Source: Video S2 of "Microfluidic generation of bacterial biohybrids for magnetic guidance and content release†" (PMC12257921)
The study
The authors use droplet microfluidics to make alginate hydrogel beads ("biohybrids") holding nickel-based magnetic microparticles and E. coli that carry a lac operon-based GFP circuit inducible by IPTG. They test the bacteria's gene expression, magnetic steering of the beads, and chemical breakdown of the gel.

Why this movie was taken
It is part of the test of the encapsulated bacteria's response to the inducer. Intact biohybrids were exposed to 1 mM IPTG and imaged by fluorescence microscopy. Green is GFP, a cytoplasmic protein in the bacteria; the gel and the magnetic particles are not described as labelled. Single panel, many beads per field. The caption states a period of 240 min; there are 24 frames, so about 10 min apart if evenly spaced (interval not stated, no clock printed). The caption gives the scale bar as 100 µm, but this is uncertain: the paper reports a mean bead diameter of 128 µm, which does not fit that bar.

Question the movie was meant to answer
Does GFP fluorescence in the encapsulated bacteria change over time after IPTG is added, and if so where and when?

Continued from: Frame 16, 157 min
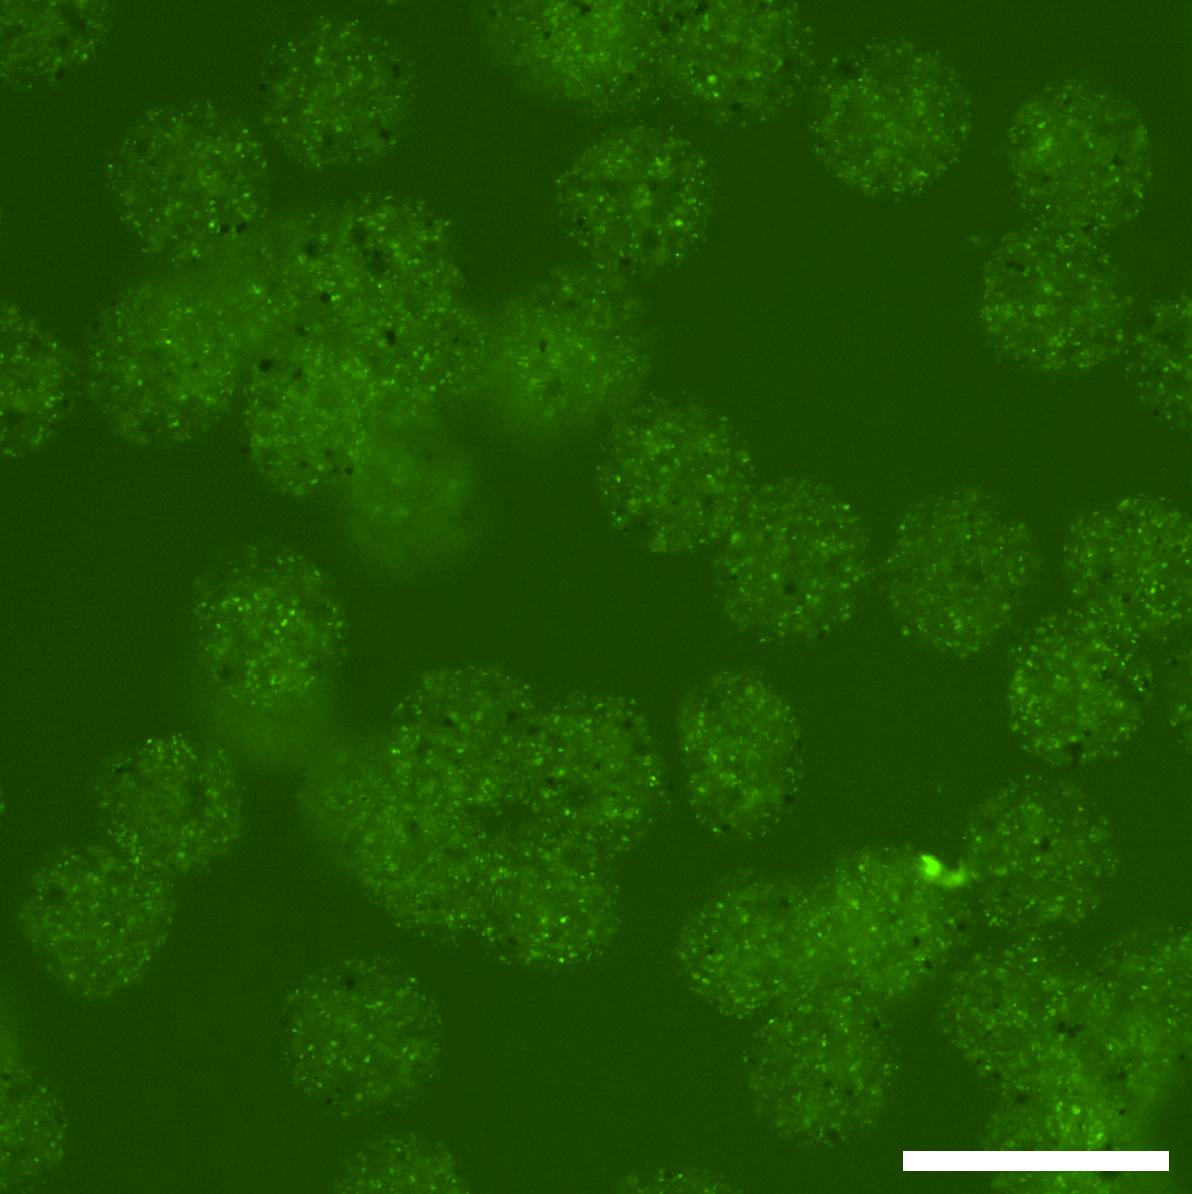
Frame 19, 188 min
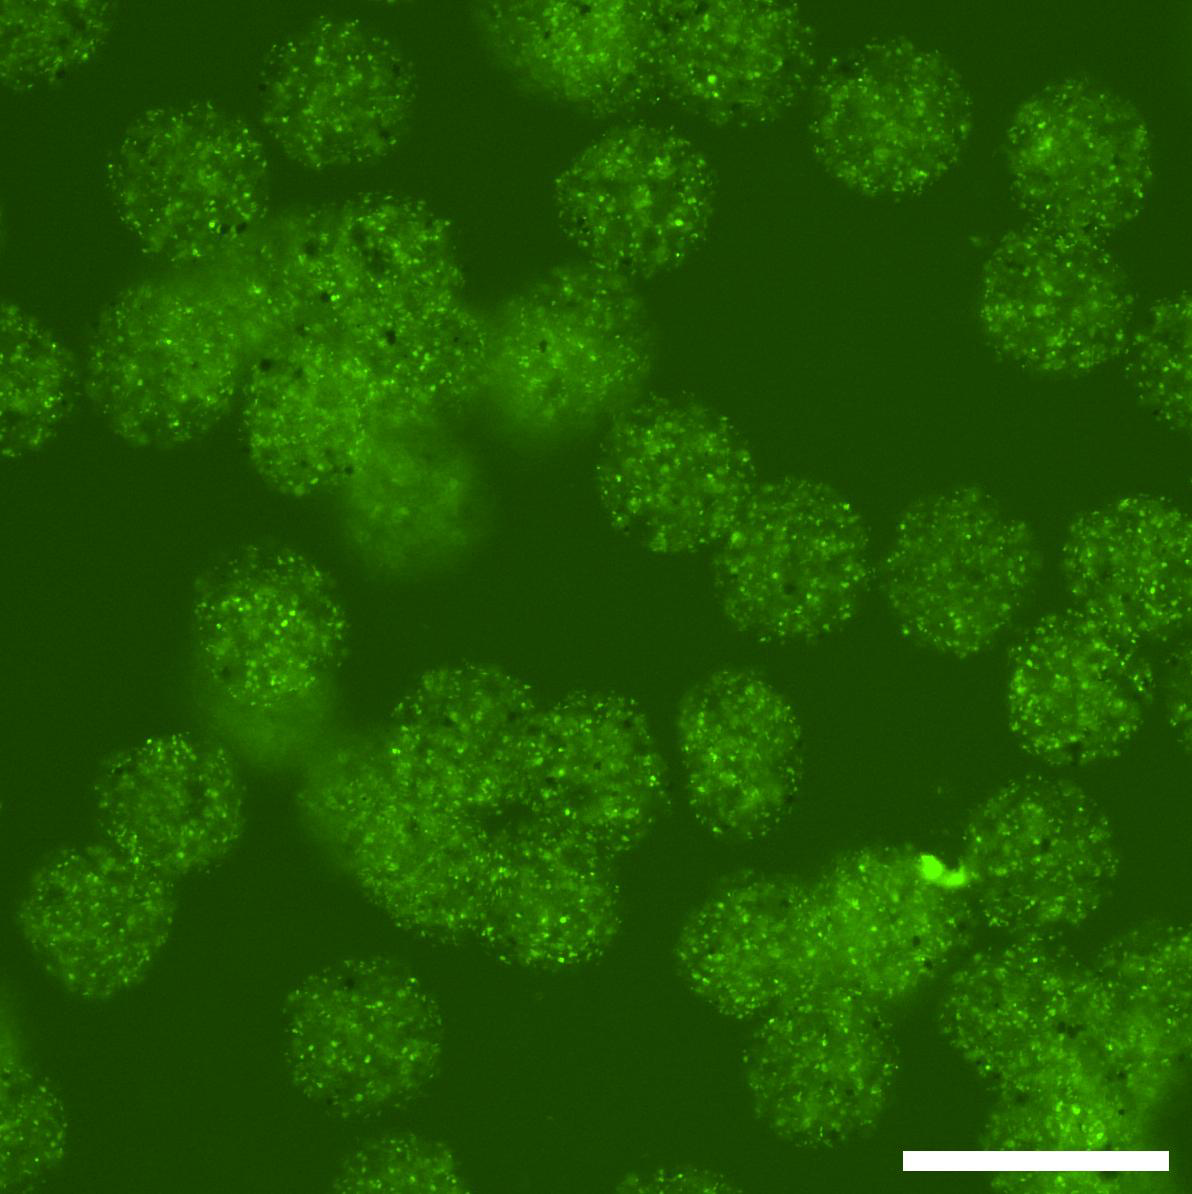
The trapped bacteria are still adding mature GFP after three hours. Points and deep haze brighten at each step from 157 to 188 min, and the steps themselves grow, with the last adding about a third more signal than the first, while the gaps between beads stay dark. Transcription, translation and oxygen-dependent maturation are therefore probably still running, without the slowdown expected if nutrients or oxygen ran short.

Because the gel keeps daughter cells inside, division spreads GFP among more cells without lowering a bead's total. A fixed number of cells making a stable GFP at a constant rate would give equal steps, so the growing steps suggest more cells, more synthesis per cell, or both, provided the display is close to linear.

Many points brighten in place, and a minority are broader, which allows small clonal clusters but does not prove them. Bead outlines hold, so neither growth nor the medium is visibly swelling or breaking the gel. A few faint specks in the gaps may be escaped cells. The curved strand's thick end is saturated on the display, so its brightness is now a poor gauge of GFP.

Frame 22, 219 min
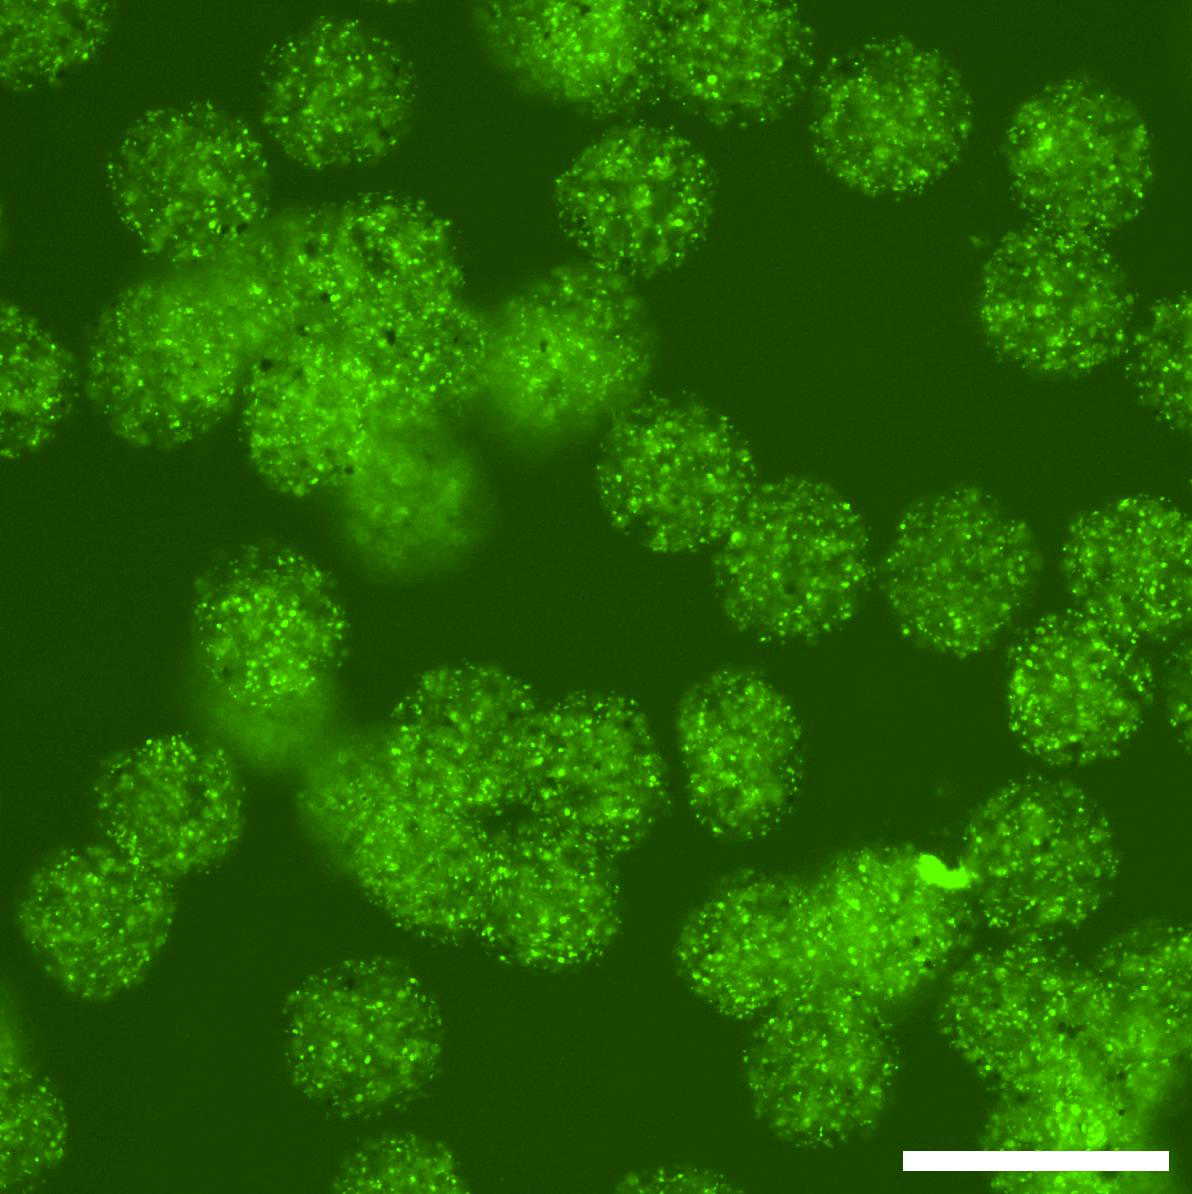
The encapsulated bacteria are still accumulating GFP at about 3 h 40 min, with no plateau. In-focus points and the haze of deeper cells brighten by growing steps from 188 to 219 min, and even strongly blurred beads gain signal, so cells at several depths remain productive. Beads rise nearly in parallel, each gaining by a similar proportion, as expected if they share the same medium and inducer.

Nickel ions can be toxic to *E. coli* at low micromolar levels (PMC6460284), but cells close to the particles are as bright as those farther away, and no unlit halo surrounds the clusters. This argues against strong local poisoning, although overlapping depths could mask a mild effect.

Many points hold their positions and look larger and more crowded. Most of that is brightness and a growing haze, and only modest broadening can be measured, so small clonal clusters remain possible in a minority. Bead outlines are essentially unchanged, so any growth is not visibly straining the gel. The few faint specks between beads have not become a spreading population, so containment still appears good. The core of the curved strand is saturated; it is probably a dense bacterial aggregate whose further GFP gain cannot be judged there.

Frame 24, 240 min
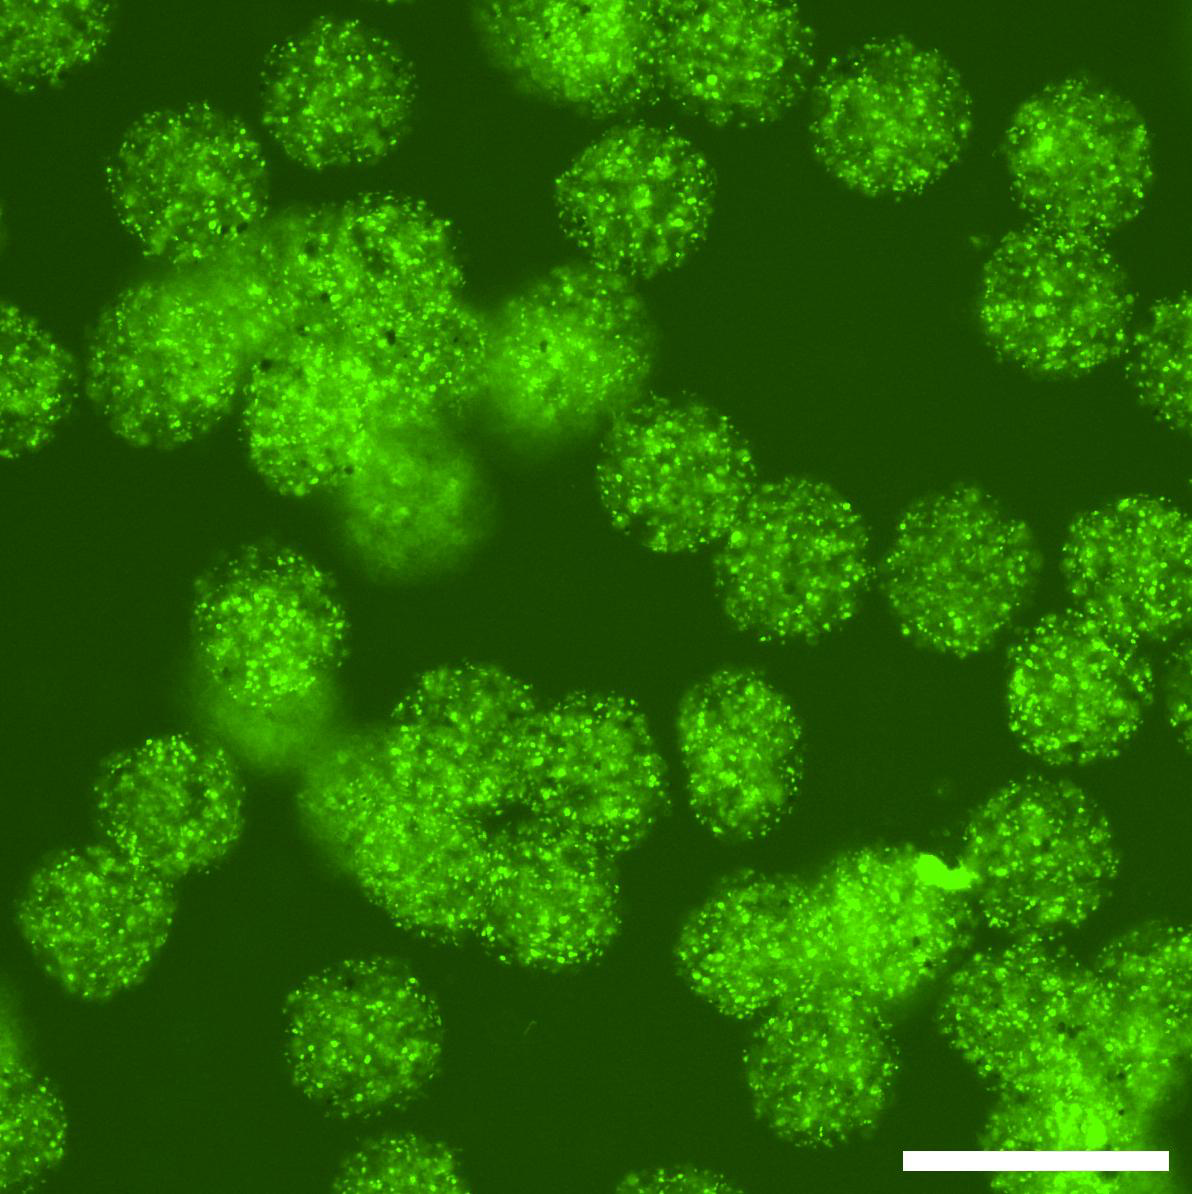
The encapsulated bacteria are still accumulating GFP at four hours, so the recording ends before the response reaches a plateau. Both in-focus points and deep haze brighten from 219 to 240 min while the gaps stay dark. The last two steps are the largest of the recording, continuing a gain that has grown from step to step, so GFP output per bead is still speeding up. The proportional rise has slowed, with bead signal now doubling in about 55 min; a multiplying population, or cells whose synthesis is still ramping up, would both fit.

Even the most blurred beads gain signal and show coarse bright patches, which could be small clusters of cells. In the crowded beads, some points now merge, through division in place or through cells nearing saturation, so brightness increasingly underestimates GFP there. The curved strand spreads slightly toward the neighbouring bead, as a growing aggregate might, although saturation could broaden it too.

Overall, GFP appears by about 20–30 min, spreads through nearly all beads by about an hour, then climbs ever faster without a persistent rim-to-core pattern. The trapped cells therefore stay metabolically active in intact gel. Without an uninduced control, the movie alone cannot separate induction from growth.

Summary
Alginate beads trap *E. coli* while letting small molecules in. IPTG releases LacI from the operator, the cells make GFP, and its chromophore matures with oxygen. At 0 min the circuit looked essentially off: the presumed nickel particles hinted at where beads lay, and a few faint specks among them may have been leaky cells. More pinpoints emerged around 21–31 min, a lag more plausibly set by uptake into cells, synthesis, maturation and detection than by IPTG diffusion through the gel. By 63 min lit bacteria filled faint patches in nearly every discernible bead. By 125 min they defined clear discs, including beads at other depths. Signal then kept climbing to 240 min, each step adding more than the last.

Many bright points held their positions and grew much brighter but only slightly wider. Bead outlines stayed stable and the gaps stayed dark, so the gel retained most fluorescent cells. The accelerating rise implies that many trapped cells remained metabolically active for four hours, and it would fit a growing population.

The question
Yes: GFP fluorescence increases, and the movie answers when and where clearly at bead scale. It is essentially absent at 0 min, first detectable around 21–31 min, widespread but faint at 63 min, obvious at 125 min, and still accelerating at 240 min, when bead signal above the gaps is about six times that at 125 min. It arises as points throughout the beads, with no persistent rim-to-core sequence, while most space between beads stays dark.

The cause is answered only partly. Without an uninduced control, the movie cannot prove that IPTG drives the rise or separate GFP per cell from cell number. Unlit cells are invisible, so the responding fraction is unknown, and late saturation limits quantification.

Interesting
1. Bead signal gains more at every step. A fixed number of cells making stable GFP at a constant rate would give equal steps, so either cells multiply or each speeds up. Growth in the gel is plausible: the study's brightfield movie shows colonies enlarging over 12 h, yet most points here barely widen, and blur could hide small clusters. Freed cells in its companion fluorescence movie instead level off at about 2 h, though their medium and settling differ. Confidence in the acceleration is high if the display is near linear; in growth, moderate. Confocal time-lapse with a constitutive second reporter would separate growth from induction.

2. A curved strand at the edge of a bead, beside its neighbour, appeared early as haze and became the brightest object; its thick end was saturated from about 146 min. Before that it brightened in step with the beads. It is probably a dense bacterial aggregate, perhaps poorly encapsulated cells. Confidence is moderate, since its early glow could be partly autofluorescence. DNA and matrix stains with shorter exposures would test this.

3. Cells near the particles are as bright as cells farther away, with no dark halo, suggesting little local nickel toxicity or shortage of nutrients. Confidence is low to moderate because depths overlap. Three-dimensional mapping of GFP and viability against particle distance, with particle-free beads as controls, would test it.

